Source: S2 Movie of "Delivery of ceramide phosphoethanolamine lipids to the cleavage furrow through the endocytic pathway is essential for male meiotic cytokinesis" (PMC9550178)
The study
The authors ask what ceramide phosphoethanolamine (CPE), a sphingolipid, does in the Drosophila testis. They compare control males, cpes mutants (which lack the enzyme that makes CPE) and rescued mutants, partly by live imaging of spermatocyte cysts released from dissected testes into culture medium.

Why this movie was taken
It is the control for the mutant and rescue movies. It shows an intact cyst (16 interconnected spermatocytes wrapped by two somatic cyst cells) imaged through meiosis I. Green: Sqh-GFP, the myosin II regulatory light chain under its own promoter, a marker for the actomyosin contractile ring. Red/orange: Feo-mCherry (Ubi-p63E promoter), a microtubule cross-linking protein, a marker for the central spindle; in interphase it is in the nucleus. Spinning disk confocal z stacks (about 80 slices, 0.5 µm apart), shown as one 3D view inside a box; stacks about 2 min apart, 43 frames, clock 0:00:00 to about 1:23:58. Scale bar 7 µm. Other cells lie at the edges.

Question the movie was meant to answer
In control spermatocytes, where are the myosin and Feo signals during meiosis I, and how do they change over time and relative to each other?

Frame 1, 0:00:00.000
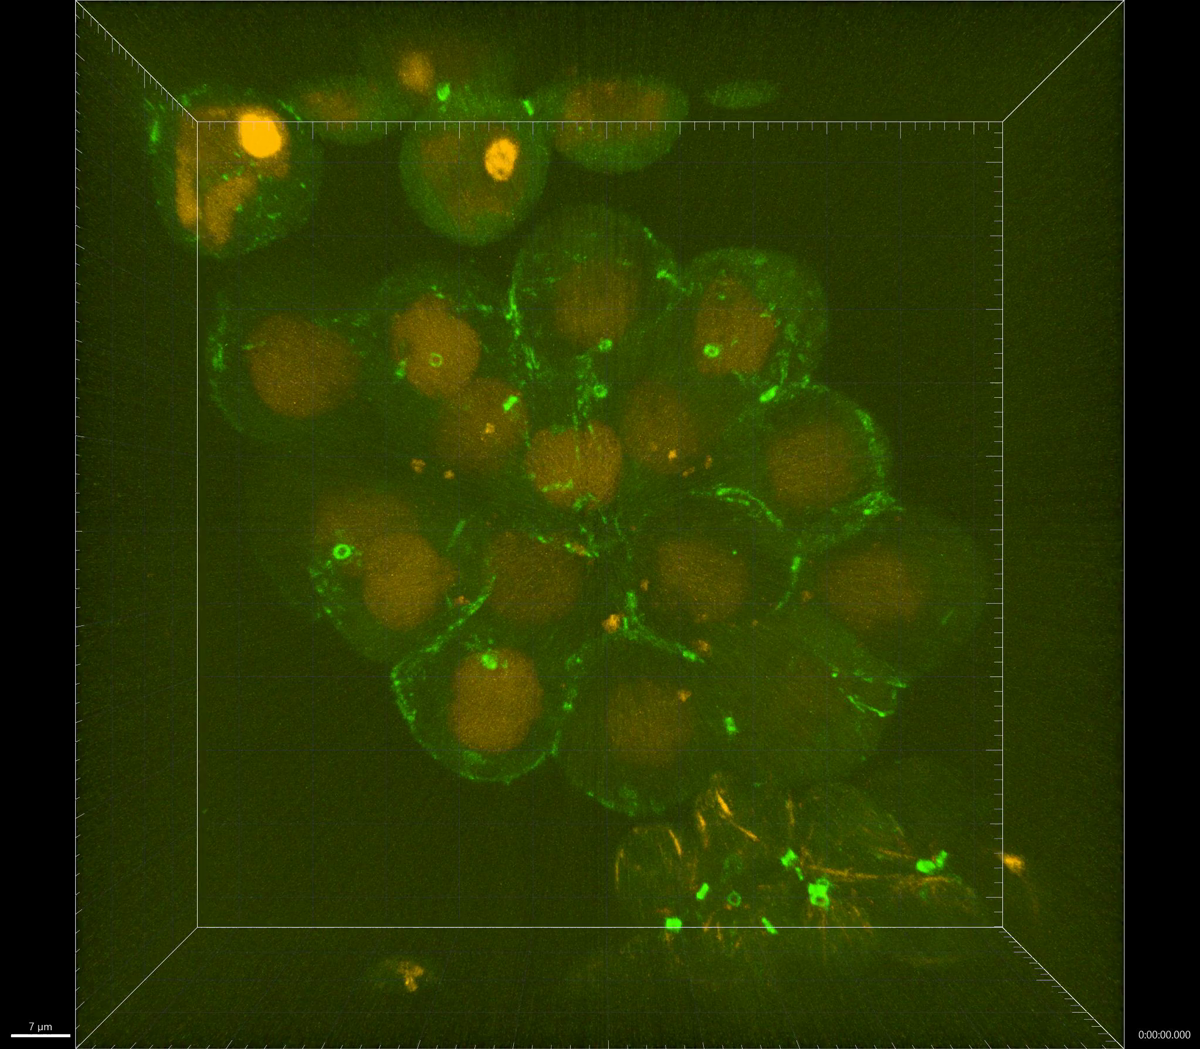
These sixteen sister spermatocytes are poised to enter meiosis I but have built no division machinery yet. Feo fills a large round nucleus in nearly every cell, so most nuclear envelopes are still keeping it away from cytoplasmic microtubules. One cell at the cyst edge has almost no nuclear Feo and may be ahead of its sisters, though it could simply lie deeper in the stack.

Myosin II sits in patches and strands along the cell surfaces and contacts, with no equatorial band in any cell. Some of the cortical signal could belong to the enveloping cyst cells. The small, bright myosin rings and short bars between cells are probably ring canals seen face-on and edge-on: the stabilised remains of incomplete mitotic cytokinesis, which keep the sisters' cytoplasm joined.

In other work on dividing cells, Feo (the fly PRC1) cross-links antiparallel microtubules into the anaphase central spindle, which helps position Rho activation at the equator; myosin II and actin then assemble there and constrict. This control tests where and when the two signals meet when CPE is present. A neighbouring cyst already has filamentous Feo bundles and bright myosin rings, so it is probably at a later stage, in or just after meiotic division.

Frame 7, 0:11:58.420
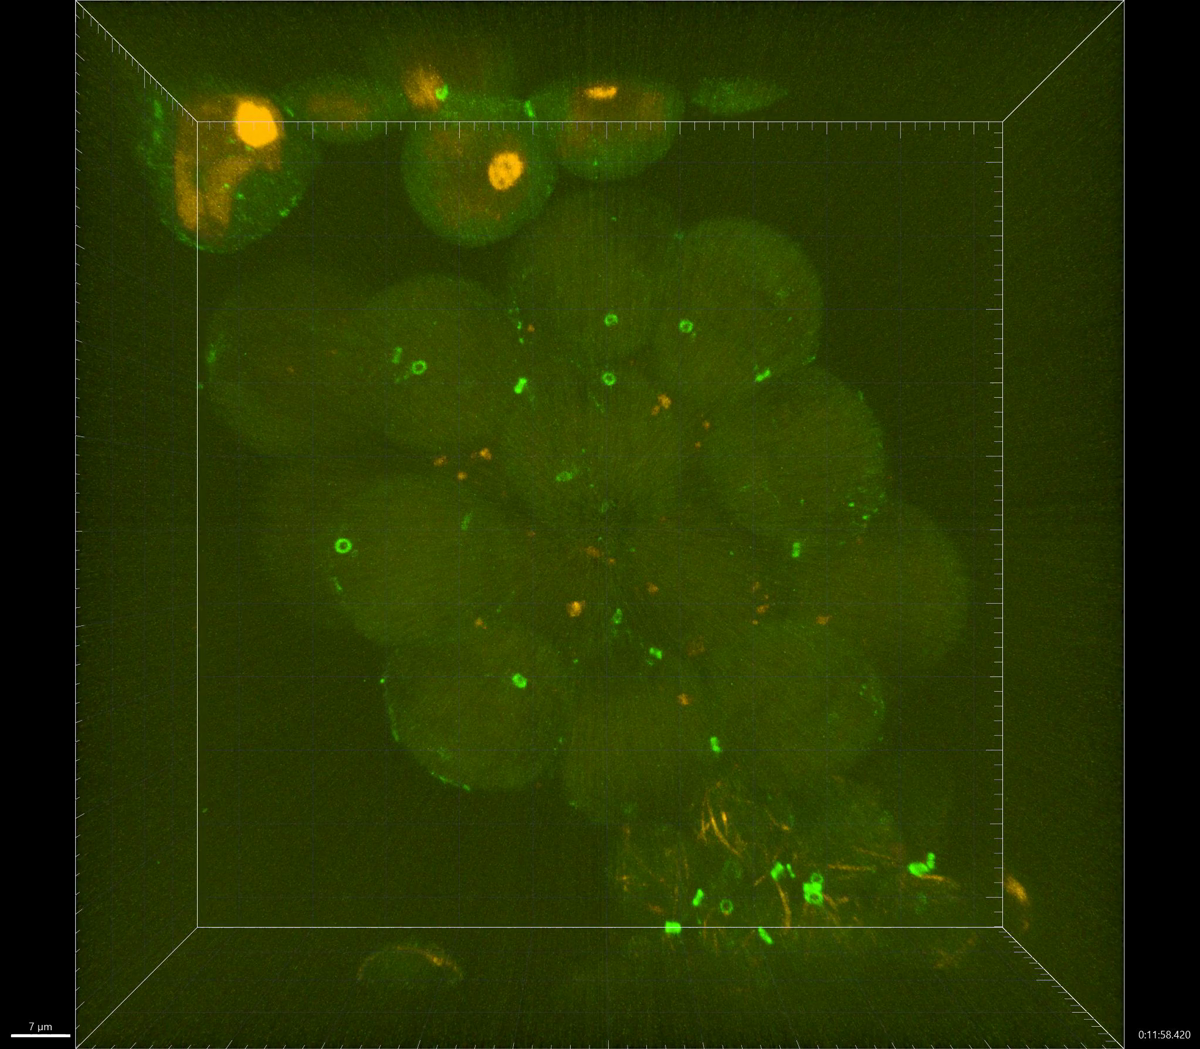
The cyst has entered meiosis I: the spermatocytes release Feo from their nuclei in a wave that takes about eight minutes. Cells near the sister that already lacked nuclear Feo lose it early and those on the far side last, which supports that cell having been ahead rather than merely deep. Neighbouring cells outside the cyst keep bright nuclear Feo, so bleaching does not explain the loss. Probably Cdk1 activity, perhaps coordinated through the shared cytoplasm, makes the nuclear envelopes permeable. Feo stays diffuse, without spindle-like bundles; in other cells, Cdk1 phosphorylation restrains PRC1-family cross-linkers until anaphase.

Cortical myosin II disperses too, but later: several cells that have emptied their nuclei still carry patches, and by 12 minutes only remnants remain. This probably frees myosin for later equatorial recruitment. The small rings and bars persist, strengthening their identification as stable ring canals, distinct from the dynamic cortical pool. No contractile ring has formed yet.

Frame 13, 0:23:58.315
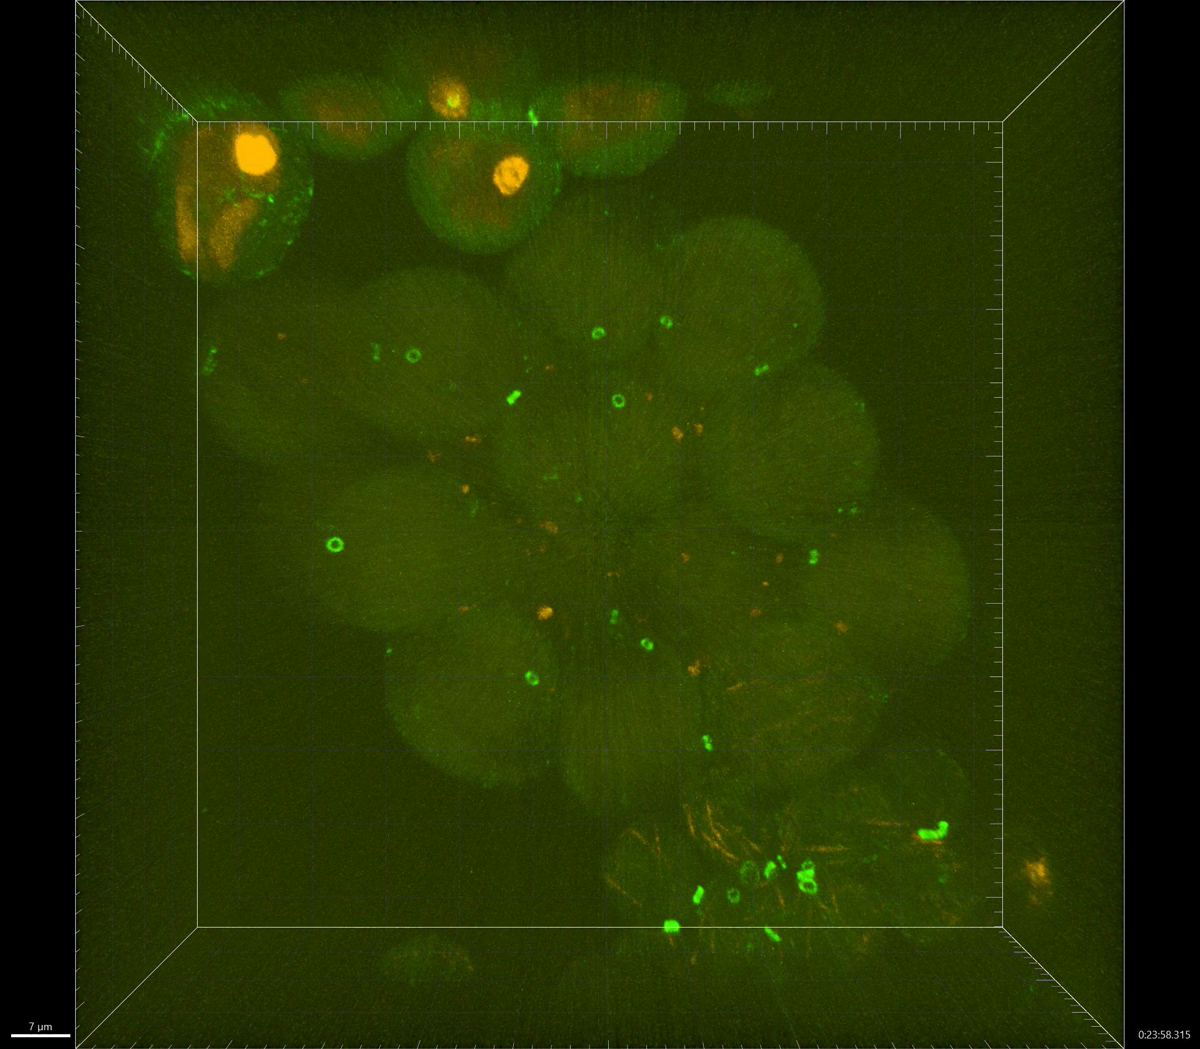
Most of the spermatocytes now sit in a long, quiet stretch, probably prometaphase to metaphase: for about ten minutes Feo stays diffuse, with no bundles, while the remaining cortical myosin thins further to a few specks. Spindles are probably assembling and chromosomes aligning unseen, since neither marker labels them, with high Cdk1 activity keeping Feo off microtubules.

The first break comes at the end. In the spermatocyte next to the neighbouring cyst, the same one whose nucleus was already almost empty of Feo at the start, Feo gathers onto several fine, roughly parallel filaments running through the cytoplasm, absent or barely detectable two minutes earlier. The cell that entered meiosis first is therefore also the first to enter what is probably anaphase, when falling Cdk1 activity would let Feo cross-link microtubules; its sisters have not followed. The bundles are still spread out, without a compact midzone, and no myosin band is evident at its equator. In this cell, then, Feo binding precedes visible myosin recruitment.

The ring canals keep their myosin throughout, so their pool is held separately from the dispersing cortical one.

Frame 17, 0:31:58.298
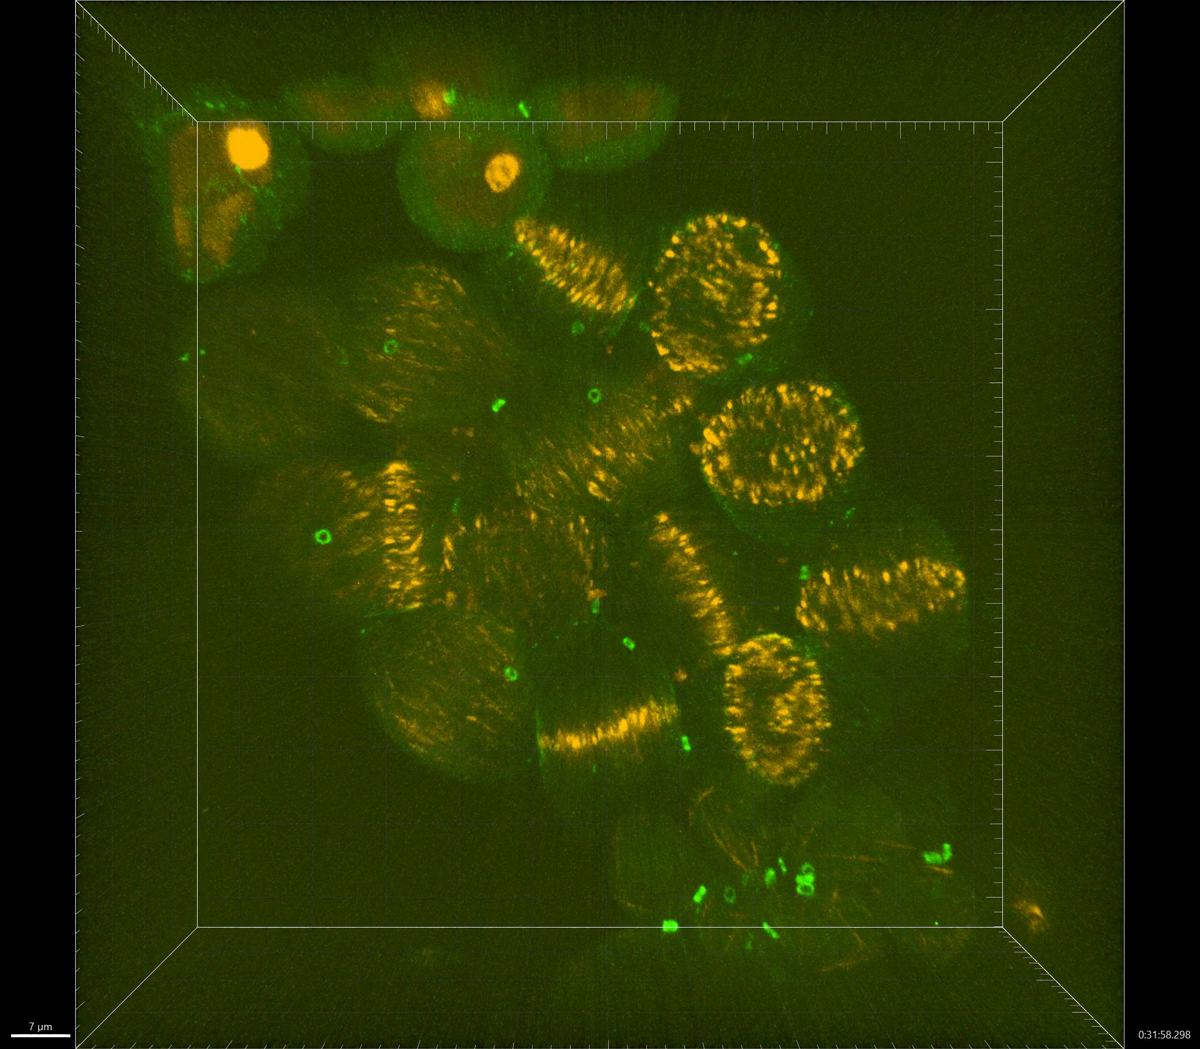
Anaphase now sweeps through the cyst, and Feo builds a central spindle in nearly every visible spermatocyte. The cell next to the neighbouring cyst leads, nearby sisters and those along the same flank follow within two to four minutes, and the opposite flank comes last, with the farthest cell still largely diffuse. This closely repeats the order in which the cells emptied their nuclei about 25 minutes earlier, so each cell probably carries its early or late start through to Cdk1 inactivation; the shared cytoplasm may set the original gradient.

Within each cell the change is fast: fine, scattered filaments become short, thick, parallel bundles gathered at the equator within about two to four minutes, probably as Feo concentrates where antiparallel microtubules overlap. Side-on cells show a band spanning nearly the cell's width. Face-on cells show a disc of bundles, densest around the rim; the leader also has an inner cluster, fitting the peripheral and interior central-spindle populations described in fly spermatocytes [PMC8870657].

Myosin II lags but begins to return. Beside the leader, a side-on sister gains a faint myosin strip along its flank, several micrometres long and overshooting the Feo band toward both poles. No cell yet has a continuous ring or obvious furrow.

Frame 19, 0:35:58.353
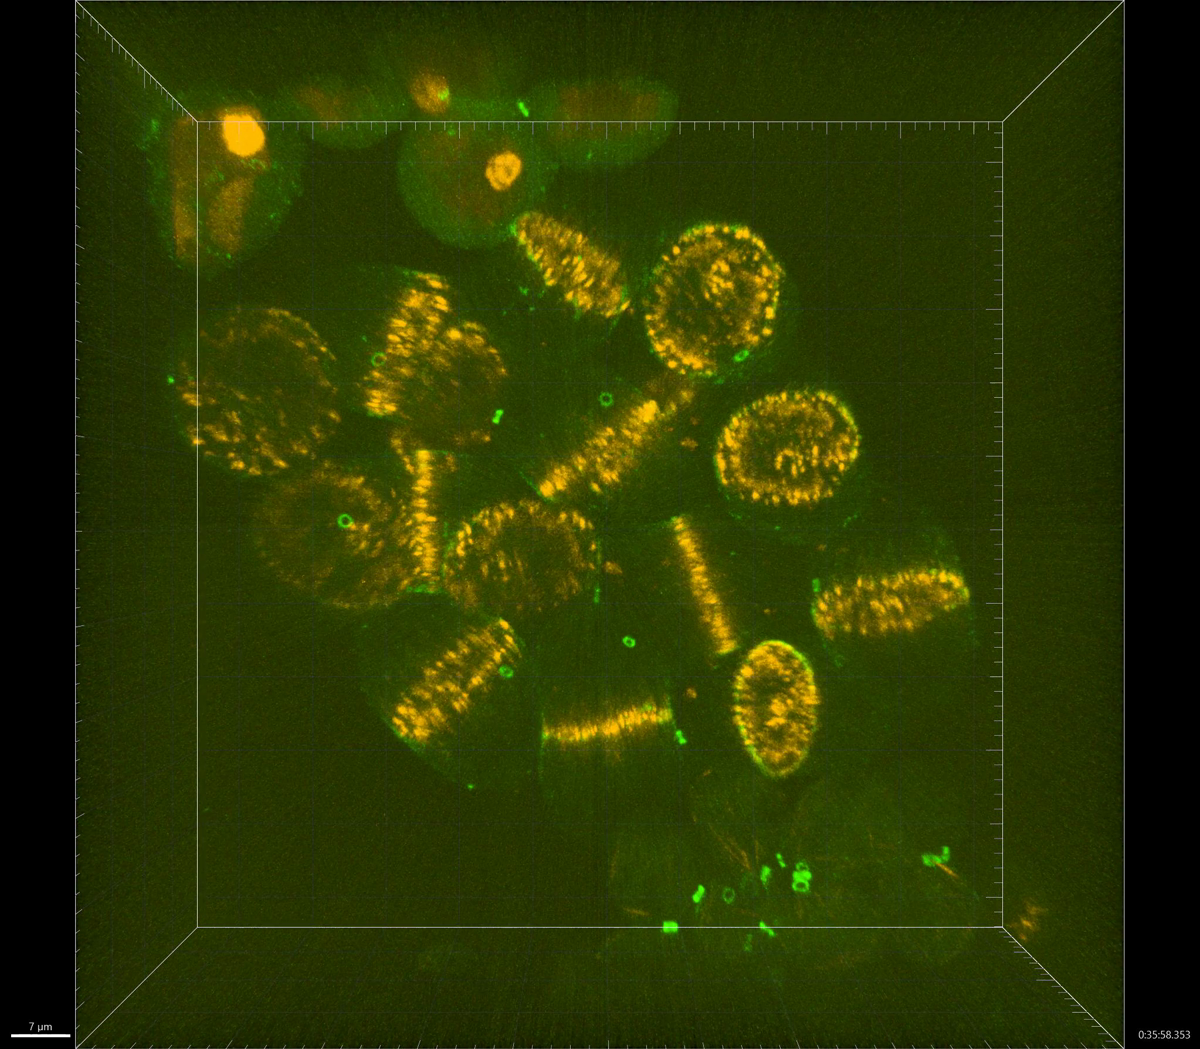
Myosin II now concentrates at the equator, in the cells where Feo is most organised. In the side-on sister beside the leader, the faint flank strip, still 5–6 µm long two minutes ago, draws into a brighter spot about 3 µm long at the edge of the Feo band. In the leader, myosin forms a thin, nearly continuous rim just outside the peripheral Feo bundles, roughly ten minutes after that cell's first filaments. Face-on sisters on the same flank show partial rims. A broad zone narrowing to a tight one matches earlier work in fly spermatocytes, where myosin first reaches the cortex without microtubules and then needs them to become a narrow band [PMC4029619]; peripheral bundles may do this here, though timing alone cannot prove it.

The leader's Feo disc has also narrowed by about 10%, so constriction is starting; most other cells show little or no furrowing.

The late flank catches up: its filaments condense into bands, and the farthest cell, diffuse four minutes ago, gains a peripheral Feo ring without a clear myosin rim. In several advanced cells, a sparser zone increasingly separates peripheral from inner bundles, supporting two central-spindle populations. Ring canals remain distinct from the new, fainter contractile myosin.

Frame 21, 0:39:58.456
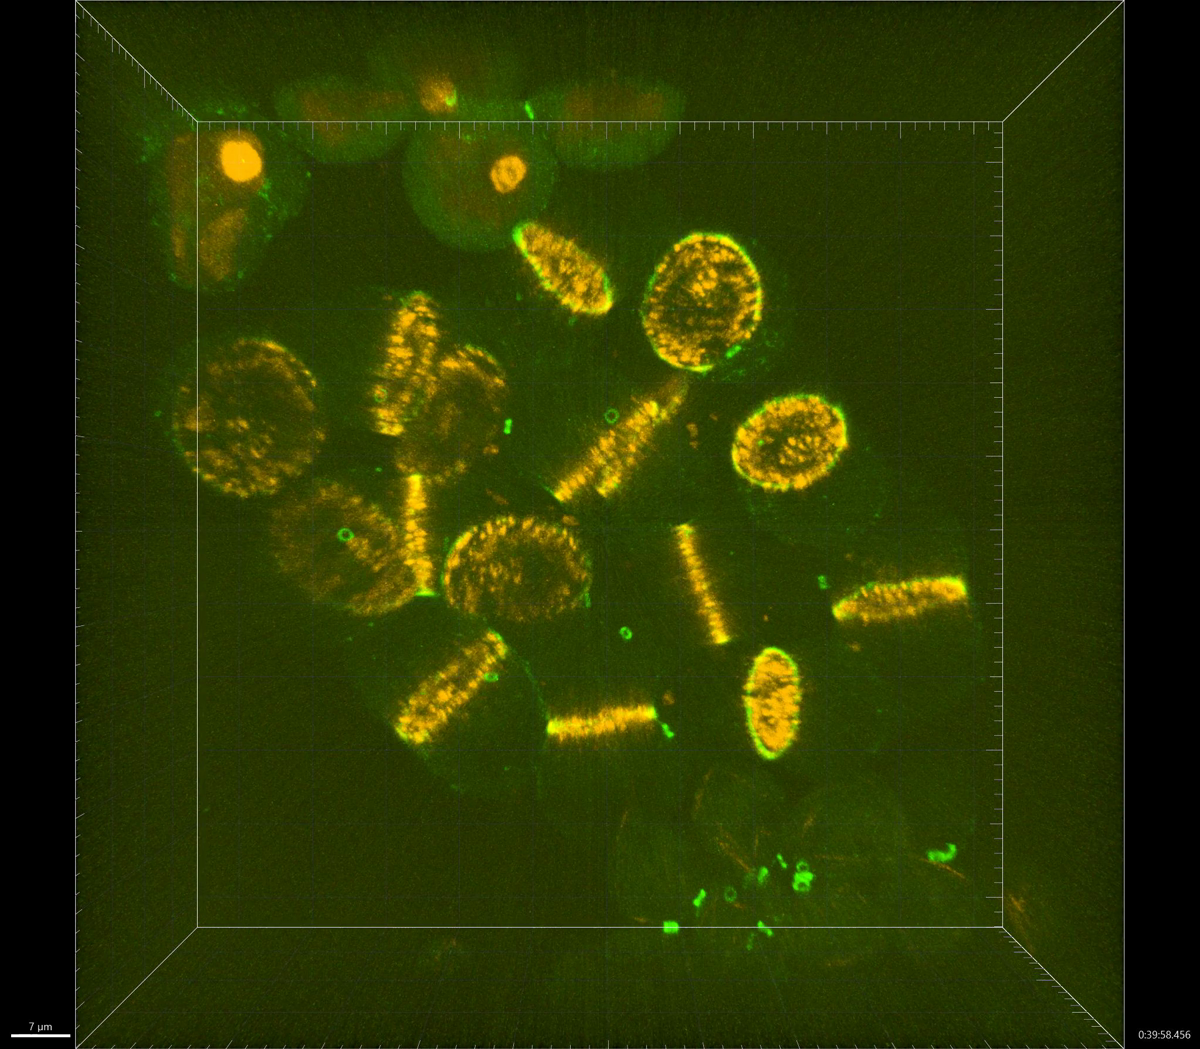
The cyst moves from building contractile rings to closing them. In most advanced spermatocytes, myosin II strengthens into a brighter, more continuous rim just outside the peripheral Feo bundles, or bright caps at both ends of side-on bands. Those Feo discs and bands narrow by roughly 10–20% in four minutes, and most close faster in the second half than in the first, so furrow ingression is under way and gaining speed as the myosin rims fill in.

Peripheral Feo moves inward with myosin and stays just inside it, suggesting that the furrow draws these microtubules along or that they remain linked to the cortex. In the leader, the sparse zone between the two Feo populations is filling in, probably because constriction packs the bundles together, as other work describes for the two populations when ingression begins [PMC8870657]; it persists in less constricted sisters.

The late flank repeats the sequence: one face-on cell gains a partial myosin rim, while the farthest still has peripheral Feo with little myosin and only slight narrowing. Ring canals keep their size, so constriction is confined to the new rings.

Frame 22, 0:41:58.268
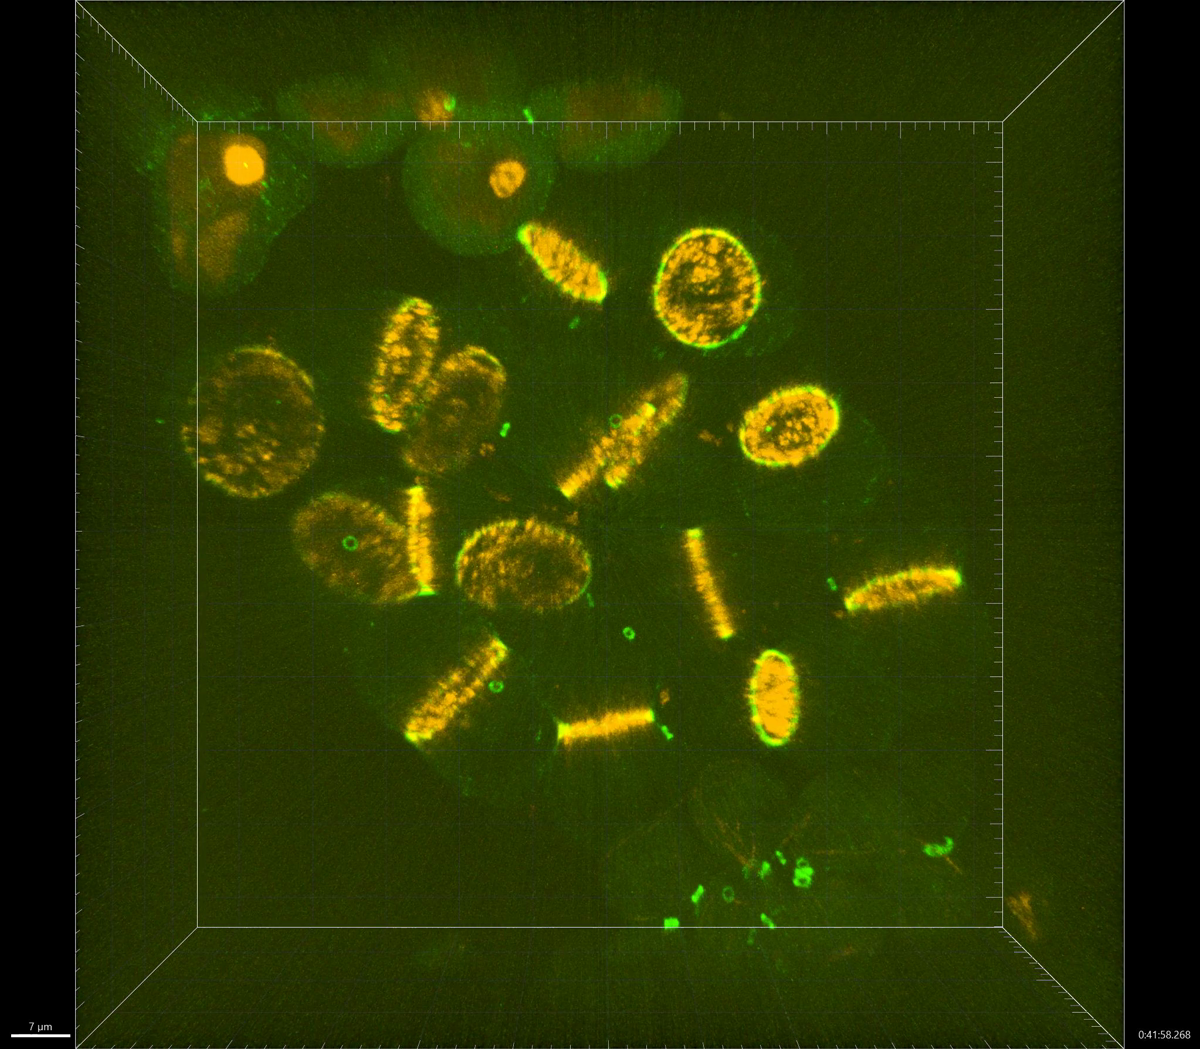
Constriction now runs through nearly the whole cyst. In most advanced cells it holds about the pace reached two minutes ago rather than speeding up much further: the leader, its face-on sisters and most side-on bands lose about 1.3–1.8 µm, or 10–15% of their diameter, in two minutes. The myosin II rims become smoother and more continuous as they shrink, so contraction probably proceeds while myosin is still being recruited or compacted.

Peripheral Feo stays just inside the myosin at every stage, so ring and central spindle close together. The leader's Feo is now almost one packed mass, whereas its less constricted sisters keep a sparse zone, supporting crowding by the furrow, although added Feo binding could contribute.

The late flank has entered the same phase: the farthest cell gains a thin, partial myosin rim and narrows by only about 5%. Its delay therefore looks like later timing rather than failed recruitment. Ring canals remain unchanged in size.

